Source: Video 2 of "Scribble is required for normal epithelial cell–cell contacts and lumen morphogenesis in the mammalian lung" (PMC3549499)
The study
The authors examine lungs of Scrib mutant (Circletail) mouse embryos, and use antisense morpholinos to lower Scrib in cultured lung explants and cell cultures, to test what Scrib does in the airway epithelium during branching and lumen formation.

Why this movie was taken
It is the Scrib morpholino condition; Video 1 is the control morpholino. Lungs from E11.5 embryos expressing GFP from the beta-actin promoter were cultured for 48 h with 15 µM morpholino (a partial knockdown), then filmed on a confocal microscope with a stage incubator. GFP is shown in grey; it is a general cell label, not a junction or Scrib marker. Images were stated to be taken every 4 min over 24 h and exported at 20 frames/s; the file has 301 frames (some repeated), so the exact time per frame is unsure. Two panels show the same field: left, apparently raw; right, a smoothed copy with red marks, probably computer-detected spots (not explained in the paper). No clock or scale bar.

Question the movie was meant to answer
How do epithelial cells in the distal lung buds move and sit relative to their neighbours over time when Scrib is reduced?

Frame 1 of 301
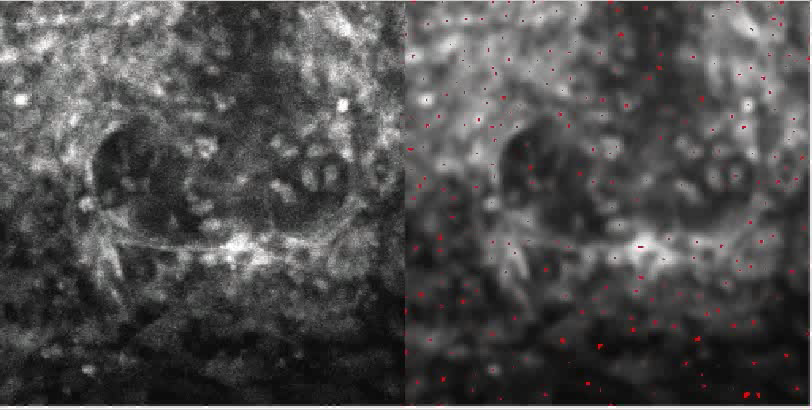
The distal lung bud is a hollow epithelial tip embedded in mesenchyme. Its epithelial cells normally stand side by side, with apical faces on a fluid-filled lumen and bases on a basement membrane. Junctions hold them together as they divide, shift and push out new branches. In other epithelia, Scrib works with Dlg and Lgl to define the basolateral side and stabilise junctions, and it also interacts with Vangl2 in planar polarity. After 48 h of partial Scrib knockdown, the question is whether bud cells keep their neighbours and a coherent lining around the lumen.

At the start, the tissue is still organised into compartments. A low-GFP domain, probably the bud interior or part of its lumen, is sharply bounded on one side and along its base by a thin, curved GFP-positive edge. This edge may be flattened cells or a tissue interface. Elongated cells beside it resemble mesenchyme. Inside lie rounded, sometimes ring-like cells, singly or in small groups, rather than an obvious columnar layer. They could be poorly integrated epithelial cells, mitotic or dying cells, or epithelium cut obliquely. GFP does not mark junctions or cell type, so one frame cannot attribute this arrangement to Scrib loss; the cells' movements will be more informative.

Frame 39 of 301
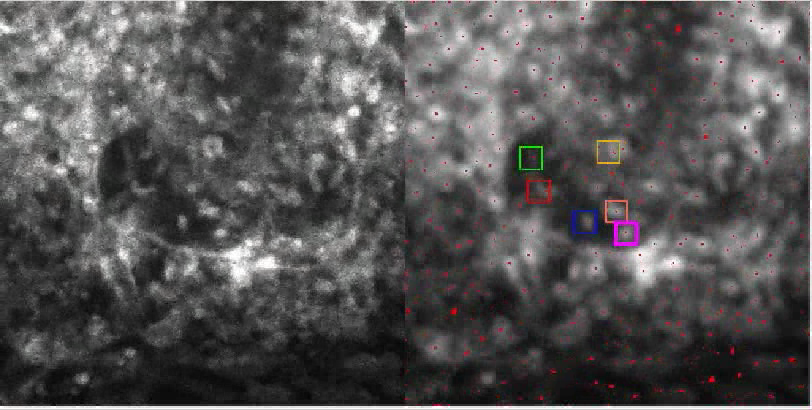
Within the bud, the marked cells are largely keeping their places. The five cells boxed by mid-interval, joined later by a sixth, shift by less than about a cell width and keep the same order relative to one another. The close pair near the basal edge stays together, and the ring-like cell above them persists. So cells that look isolated in GFP are probably held by dimmer neighbours or matrix, which makes free drifting in open lumen less likely. The first 21 frames repeat one image, so at the stated 4 min per image this stability covers only about 70 min. That is short enough for a cell to stay rounded through mitosis, so dividing cells remain possible among the rounded ones.

On the opposite side of the bud, the distinct ring-like group gives way to a more evenly GFP-positive, crowded texture. Cells may be rearranging or entering this plane, but a small focal shift could do the same. Any neighbour exchange caused by low Scrib is not yet evident among the marked cells.

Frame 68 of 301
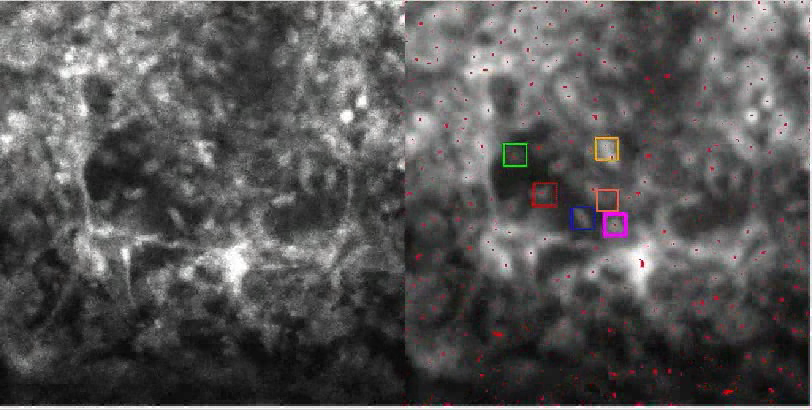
The bud is changing shape at its margins faster than its marked cells are changing neighbours. On one flank the thin GFP-positive wall becomes sharper and moves outward by about half a cell width. The nearest marked cell moves with it, widening its gap from the next cell inward. Along the base the curved edge flattens, and the close pair shifts slightly inward together. All six marked cells keep their order, so the small spacing changes fit tissue deformation better than cells letting go of each other.

A second low-GFP region emerges on the opposite side, beside its own thin edge, and a small pocket opens higher along the first wall. The edge therefore probably outlines a wider bud, perhaps as flattened mesenchyme against the epithelium. Fluid pressure or contractile mesenchyme could reshape it, and the dense basal cluster between the two low-GFP regions could mark an early cleft. A focal shift could also reveal these regions, and none of this isolates an effect of Scrib.

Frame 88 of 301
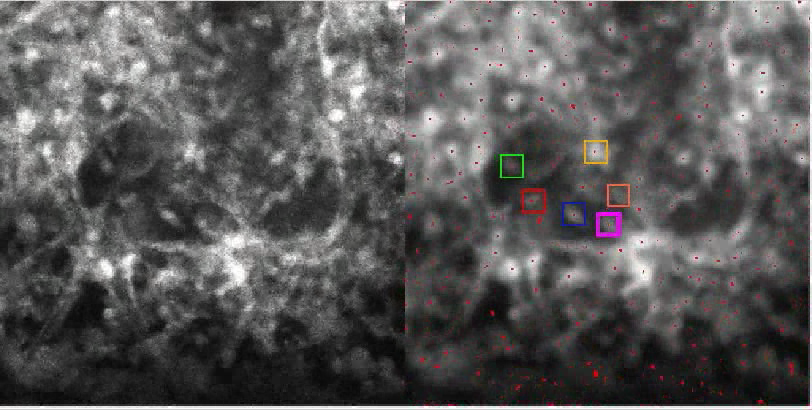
The bud now reads more clearly as two lobes around a shared basal cluster. The second low-GFP domain gains a curved GFP-positive wall, and the basal edges of both domains meet at the cluster. This strengthens the early-cleft reading, although the wedge has not clearly deepened. A few spindle-shaped cells cross the second domain and then fade from it, so cells probably move through or out of this plane. In the first domain, faint curved strands appear and its wall blurs, perhaps as cells or folded epithelium enter the section; focal drift could contribute.

Most marked cells drift together toward the first flank. The flank cell also moves toward the bud's floor, which undoes about a third of its earlier separation from its inner neighbour. One cell differs: the cell above the basal pair passes to the other side of its neighbour, a relative shift just under a cell width. This is the first hint of neighbour rearrangement, but most of the shift comes in one late step on a dim cell, so a tracking jump is possible. Without the control, it cannot be assigned to low Scrib.

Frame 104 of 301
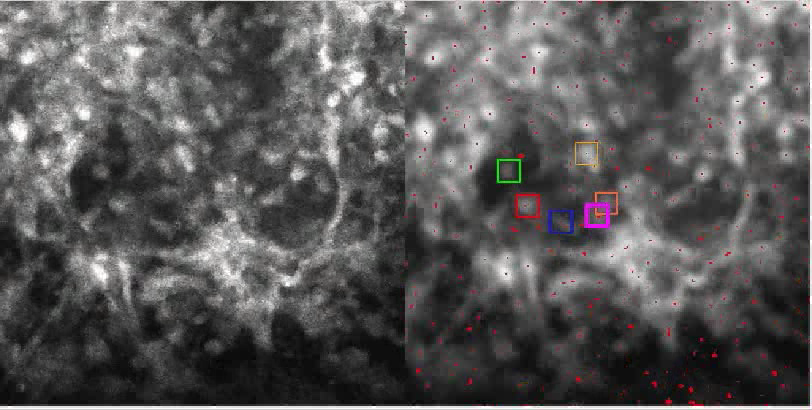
The second lobe is rounding up. Its low-GFP interior becomes nearly circular, its GFP-positive wall forms a more continuous arc, and its floor bulges distally by over half a cell width. A dim band now lies between its darkest core and that floor, possibly part of an epithelial lining. Fluid pressure or growth inside a confining wall would probably do this, though a section moving toward the lobe's widest level would look similar. The cluster between the lobes loosens from a compact mass into a broader mesh of dark-centred cells. Its proximal edge advances between the lobes by about a third of a cell width, beyond the drift of the field, so the cleft is probably deepening slowly.

In the first lobe, the faint strands fade and the edge of its floor blurs. The isolated flank cell changes from elongated to rounder while barely moving, perhaps because it turned or detached locally.

Most marked cells continue drifting together toward the first flank. One cell near the floor instead moves proximally and closes on its neighbour, but their spacing fluctuates, so stable new contact is unproven. The earlier order switch persists, which makes brief jitter less likely; a lasting track swap remains possible.

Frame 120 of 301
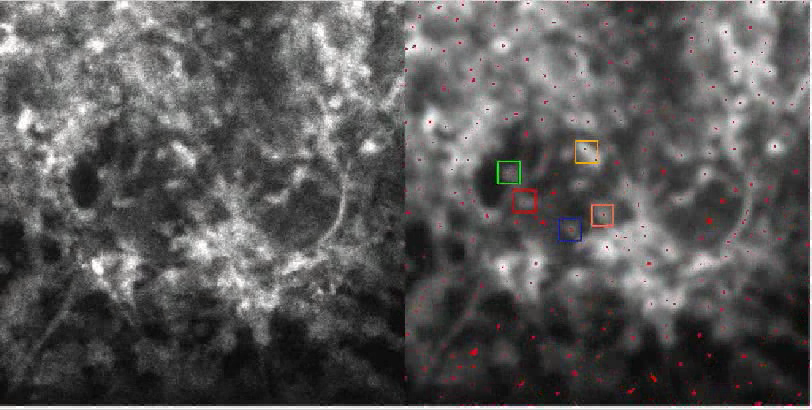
The first lobe's low-GFP interior is closing down to a small pocket. It begins as a broad, branched gap and becomes a smooth, narrow oval against the flank, as faint GFP-positive tissue fills in beside it. A slender cell or process appears next to the pocket midway and stays. The epithelium may be packing inward around a shrinking fluid space, but the lobe's basal edge also fades late, so the section may be moving out of the lobe. The second lobe keeps its thin, arched wall, but its floor draws back by about half a cell width, so its earlier distal bulge was not steady outgrowth. The cluster spreads proximally between the lobes, compatible with a cleft but also with a changed section.

The marked cells stop drifting together. One basal cell shifts early toward the cluster, widening its gap from the flank-side neighbour, then holds. The close pair's tracks converge and one ends, so my earlier reading of an order switch now looks more like two tracks competing for one dim cell. No clear neighbour exchange remains to link to low Scrib.

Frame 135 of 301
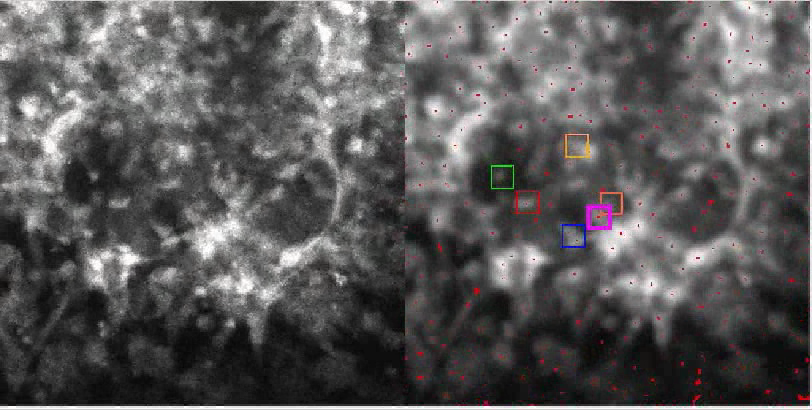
The first lobe's lining is reopening rather than continuing to close. From mid-interval, the low-GFP space spreads proximally again beside the oval pocket, a rounded cell appears at its far end, and the flank wall condenses into a thick GFP-positive band. This weakens my earlier idea of epithelium packing around shrinking fluid; shifting folds or focus fit better.

The marked flank cell now appears as a small compact body at the pocket's rim. It could be a cell tip or a shrunken, extruding cell, but it barely moves and does not visibly fragment, so death is unproven.

The other marked cells keep their order. Late on, the track nearest the cluster jumps proximally by less than a cell width while a new track starts at its old position. Division is possible, but reassignment is likelier because no rounding or splitting is visible.

The second lobe keeps its continuous wall, and a spike from the basal cluster sharpens into the mesenchyme, without clear cleft deepening.

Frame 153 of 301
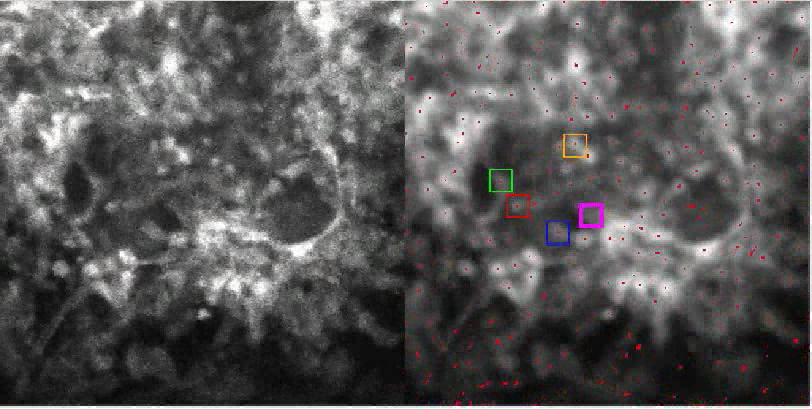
The first lobe is resolving into two small low-GFP spaces. The wider proximal space rounds off mid-interval, and a thin GFP-positive strand separates it from the oval pocket. The proximal space then narrows while the pocket persists and gains a curved rim on its inner and distal sides. The strand may be a cell edge or a fold of lining; a slightly different section could also expose it. The compact flank cell stays in place as its distinct spot blends into this rim, which weakens my extrusion idea.

The second lobe's floor sharpens into a smooth, thin arc, so its boundary remains coherent. The basal cluster spreads toward the first lobe in strands running along the bud's base, while its mesenchymal spike fades. Cells may be elongating or sliding there, but the cleft does not deepen.

Several marked cells drift toward the first flank by less than a cell width, keeping their order. One of the paired tracks beside the cluster ends, leaving division unsupported and neighbour exchange undemonstrated.

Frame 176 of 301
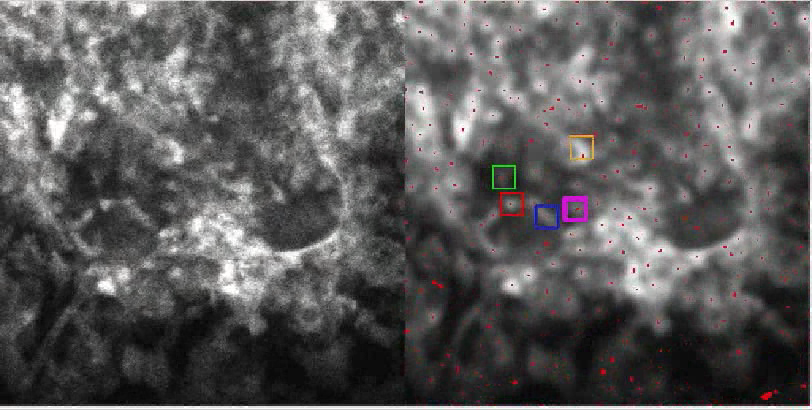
The first lobe now resolves a rounded distal domain, as scattered GFP-positive fragments line up into a nearly continuous rim on its proximal and lateral sides. The former oval pocket loses its crisp edge first, blurring into a broader low-GFP area; the fragments then join gradually. Two marked objects lie on this rim. The inner one moves proximally by less than a cell width and closes on its cluster-side neighbour in one short step, and this spacing then holds. All marked objects keep their order.

I would therefore correct my picture of isolated interior cells: at least these two are probably parts of a lining, or edges of larger, dim cells. The domain could be a small lumen being enclosed or a curved fold entering the section. GFP cannot identify the apical face, and low Scrib cannot be credited.

On the flank, a wedge-shaped cell sharpens beside a dark slit, perhaps a local separation. The second lobe keeps its smooth floor. The cluster compacts and its proximal edge advances between the lobes by nearly half a cell width, so the cleft deepens here, unless a gradual change of section mimics it.

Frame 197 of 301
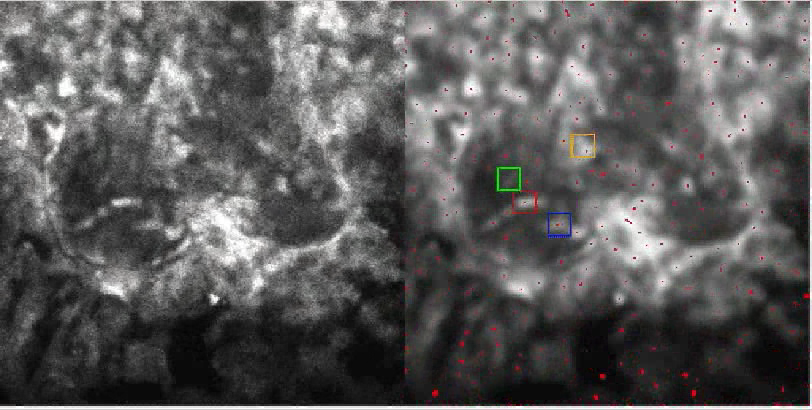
The first lobe's outer boundary becomes coherent, with a thin GFP-positive wall running down the flank and round the base to the basal cluster by the end. Inside it, the rim I described last time separates into short bars that keep their arc-like order. This corrects my picture of a small domain being enclosed: the arc lies within a larger lobe. It could be the edge of a narrow lumen, with dim epithelium between it and the wall, or a chain of flattened cells; GFP cannot identify the apical side.

The wedge-shaped flank cell lengthens into this wall, while the slit beside it becomes a rimmed hole, so spreading or stretching is likelier than detachment. The cluster now forms a compact wedge between two curved lobes, supporting a cleft, though a focal shift could sharpen both.

The two marked objects nearest the cluster converge and one track ends, probably a tracking loss. The others keep their order, so neighbour exchange remains undemonstrated.

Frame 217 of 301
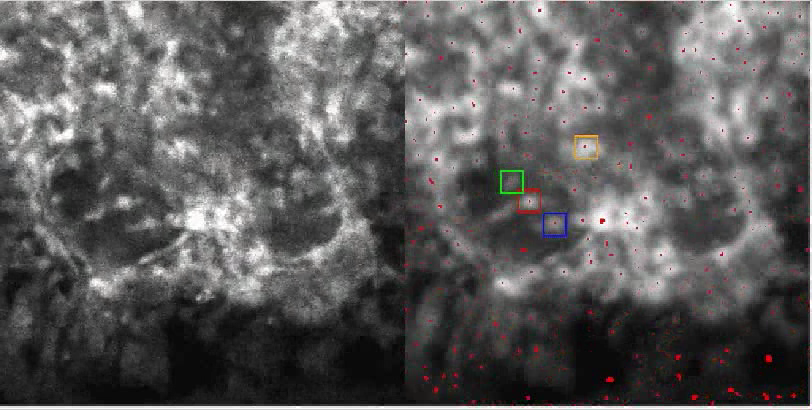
The first lobe keeps its coherent boundary while the arc inside it briefly joins up, then breaks apart. Its bars link into a nearly continuous strand reaching the basal cluster by mid-interval, then separate into short pieces, though the chain's overall position holds. This favours one thin, continuous structure cut at slightly different levels, such as a fold or the edge of a narrow lumen, over independently wandering cells. The low-GFP interior deepens on both sides of it, so which side is lumen remains unresolved.

The lobe's basal wall sharpens into a smooth line anchored at the cluster, and the flank wall splits into two parallel strands, perhaps flattened mesenchyme lying against the epithelium. The cluster's apex condenses into a compact GFP-rich body between the lobes, while the tissue basal to it becomes a looser mesh. Cells may be packing at the cleft, but it does not clearly deepen.

The rimmed hole beside the flank cell closes, so it was not a lasting separation. The four marked objects barely move and keep their order, giving no evidence of neighbour exchange under low Scrib.

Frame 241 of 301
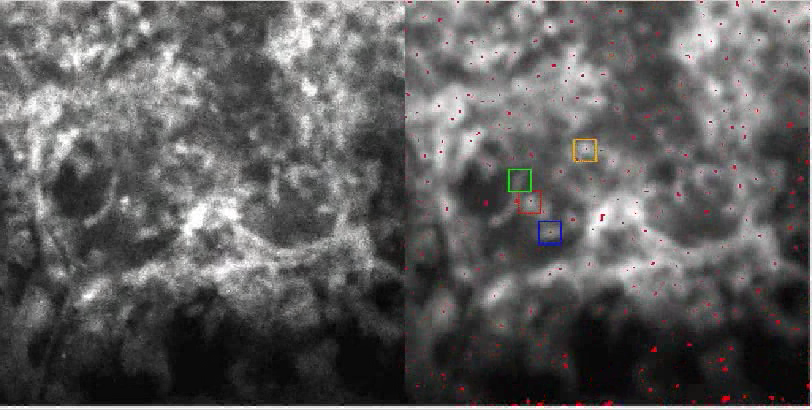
The thin structures inside the first lobe change partners, and a rounded low-GFP space takes shape against its flank. Early on, the flank-side bar of the old dome leaves the middle bar and joins the marked flank-side object. Together they form a new thin arc that curves round this space. It breaks briefly midway, then closes into one smooth curve. The middle marked object stays outside it as a compact body that rounds up. So the arc here is not the earlier dome persisting; cells or folds have regrouped, or the section now cuts a different part of one folded sheet. The flank side ends clearly darker than the cluster side, so I now lean toward a lumen there and dim epithelium beyond the arc, although GFP cannot identify the apical face.

Between the lobes, the cluster opens into a triangle: a bright apex, two limbs continuing into the lobes' floors, and a band across the base. Mesenchyme filling a cleft would look like this, but the apex does not clearly advance. The second lobe's interior gains GFP-positive texture late, from cells entering or a focal shift.

The four marked objects keep their order, each shifting by less than a cell width. The changed joins beside them could be neighbour rearrangement, but without junction or membrane labelling low Scrib cannot be credited.

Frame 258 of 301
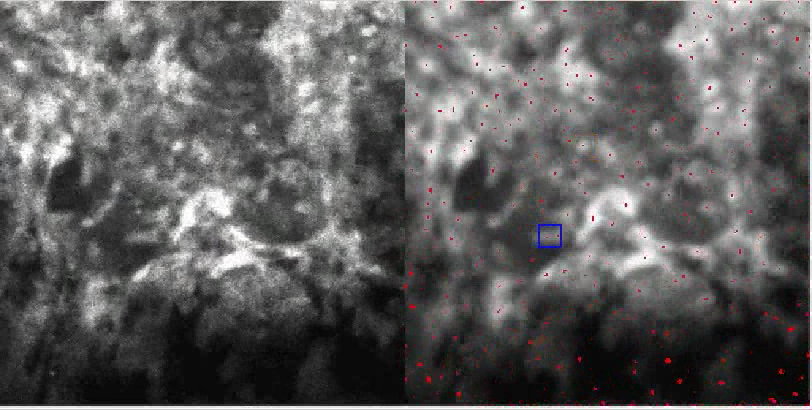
The cluster between the lobes unfolds into distinct layers. Its compact apex becomes a hollow GFP-positive arch, mostly over the second half of the interval, while a separate curved band forms distal to it, capping a rounded mesenchymal mass. The second lobe's smooth floor runs into the junction between them. Mesenchymal cells are probably aligning along the folded bud surface. The arch's outer edge also moves between the lobes by about a third of a cell width, which supports a slowly deepening cleft, although a changing section could expose the same layers.

In the first lobe, the darkest space becomes smaller and more angular beneath the wedge-shaped cell, while the thin arc stays put and straightens slightly. Dimmer tissue now separates part of the arc from that space, weakening my view that the arc directly bounds a lumen.

Three of the four tracks end one after another, without visible division or fragmentation. The compact body beside the arc fades just before its track stops, so it probably leaves the plane. The remaining object, near the cluster, barely moves. With only one track left, neighbour exchange under low Scrib can no longer be judged here.

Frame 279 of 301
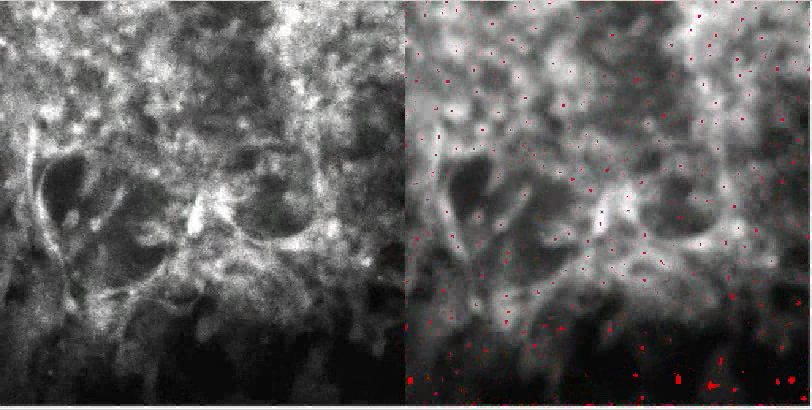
The first lobe is regaining a smooth, rounded outline, so its enclosing boundary holds together even under low Scrib. Along the flank, diffuse GFP resolves into a thin wall that lengthens distally. A second strand diverges from it proximally across a narrow gap, probably flattened mesenchyme ensheathing the bud. The lobe's floor then curves round to the cluster, though a focal shift could sharpen the whole outline.

The darkest space now lies directly against this thin wall, leaving no room for a visible columnar layer. This weakens my lumen reading: it could be a fluid gap beside the epithelium, or a lumen lined by very flat cells. At the distal rim of this space, a flat bar draws in to a compact, rounded body within about an hour. It could be a cell rounding to divide, one being shed, or a strand turning end-on; no split or fragments are seen. The inner arc keeps its place, but its distal end brightens into a round spot, so it now reads as a bar with a bead at one end.

Between the lobes, the hollow arch narrows into a wedge, and its separate band dissolves into mesh, so the layers I described were not lasting. The wedge does not clearly advance. The last track ends early, leaving neighbour exchange untestable from the marked cells.

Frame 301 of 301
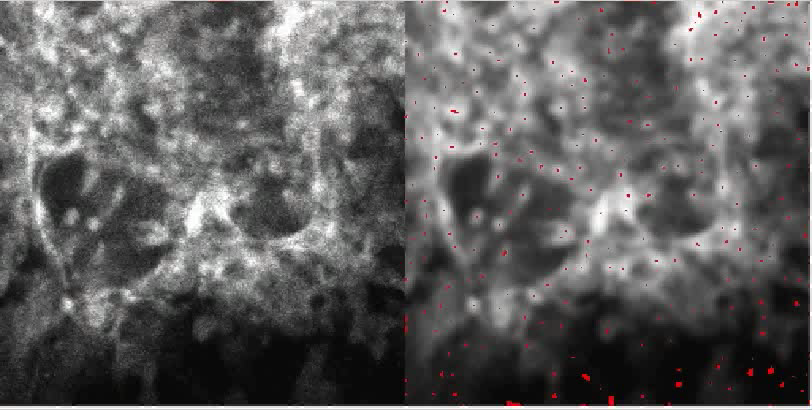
The bud barely changes in the few new images here. Only the first three frames bring new views, about 12 min; after that one image repeats, so the stillness says nothing about the cells. The first lobe keeps its enclosing boundary. Inside it, the rounded body at the rim of the darkest space and the bead at the end of the inner bar stay in place and do not divide or fragment. That is too short to tell a mitotic cell from a dying one or from a strand cut end-on. The wedge between the lobes does not advance.

The marked objects need a caution. They mostly sat on real GFP-positive bodies, so their paths are usable, apart from the dim one behind the apparent order switch. But most stood more than a cell width apart and were never shown to touch, so a stable order does not prove stable contacts. The movie ends with two coherent lobes and scattered bodies inside the first under partial Scrib knockdown. Polarity and junctions remain unresolved without suitable markers.

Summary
A lung bud branches when its epithelium and the surrounding mesenchyme reshape each other, while cell junctions keep the lining continuous. In this partial Scrib knockdown, a broad low-GFP bud with a nearly flat floor (frame 1) becomes two lobes. The second lobe rounds up by frame 104, the first changes its interior repeatedly around frames 120–176, and the first regains a continuous outer boundary by frame 197. Frames 1–21 and 282–301 repeat single images. At 4 min per image the real events are therefore about 5.5, 6.5–10 and 12 h in, within some 17 h of imaging; a true 24 h would stretch these by about a third.

The main event is a slow cleft. The cluster starts level with the bud's floor, and its proximal edge advances by about two cell widths, allowing for drift, mostly around frames 88–104, 153–197 and 241–258, with pauses between. Meanwhile the first lobe's floor extends distally and the second's ends close to where it began. The final wedge stands roughly three cell widths above the mean level of the two floors. So the tip bifurcates under low Scrib, although a slow change of section could contribute. Inside the first lobe, thin arcs and rounded bodies appear, join, swap partners and break apart.

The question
Compared with the control (Video 1), cells in this bud look less tightly packed. In the control, the bud is a compact mass brighter than its surroundings, and four boxed cells stay edge to edge, about one cell apart, for some 95 frames. Here the bud interior is about half as bright as the tissue around it. Its boxed objects start about 1.5–2 cells apart, and one spacing swings by most of a cell width before several shrink late (frames 39–241). One object beside the cluster moves about two cell widths toward the first flank by frame 194; the others move about one or less. Texture size is similar in both movies, so the scales are probably comparable.

This fits weaker cohesion, and in other work depleting Scrib in lung carcinoma cells disrupts E-cadherin at adherens junctions (PMC10761038). But there is one explant per condition, the boxed cells were not shown to touch at the start, section depth may differ, and the apparent order switch near frame 88 was probably track competition. The control bud also forms two lobes late, so splitting itself is not visibly prevented.

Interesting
1. The low-GFP domains may be mostly dim epithelium rather than lumen, with mesenchyme outlining them. My confidence is low: dim texture fills much of both lobes, but the control epithelium is bright. E-cadherin, laminin and apical aPKC staining, with z-stacks, would separate epithelium from lumen.

2. GFP-rich tissue forms the advancing wedge between the lobes (frames 241 and 301). It could be mesenchyme packing passively, or airway smooth muscle. Whether smooth muscle drives lung clefts is disputed: local differentiation has been proposed to do so, but epithelial branching persisted when differentiation was blocked genetically (PMC8212048). The wedge is clear; its identity is a guess. An Acta2 reporter, cleft-depth measurements in 3D and blocking contraction would test this.

3. Rounded bodies and short bars occur inside the first lobe, and one bar rounds up at the rim of the darkest space in about an hour (frames 266–279). They could be mitotic cells, poorly integrated cells, or edges of a fold or narrow lumen. In pseudostratified epithelium, such as embryonic lung, mitosis is confined to the apical surface (PMC8570695), so a dividing cell there would mark that space as lumen. Confidence in any one reading is low. A membrane reporter with labelled nuclei, a caspase-3 sensor and z-stacks in control and knockdown buds would distinguish them.

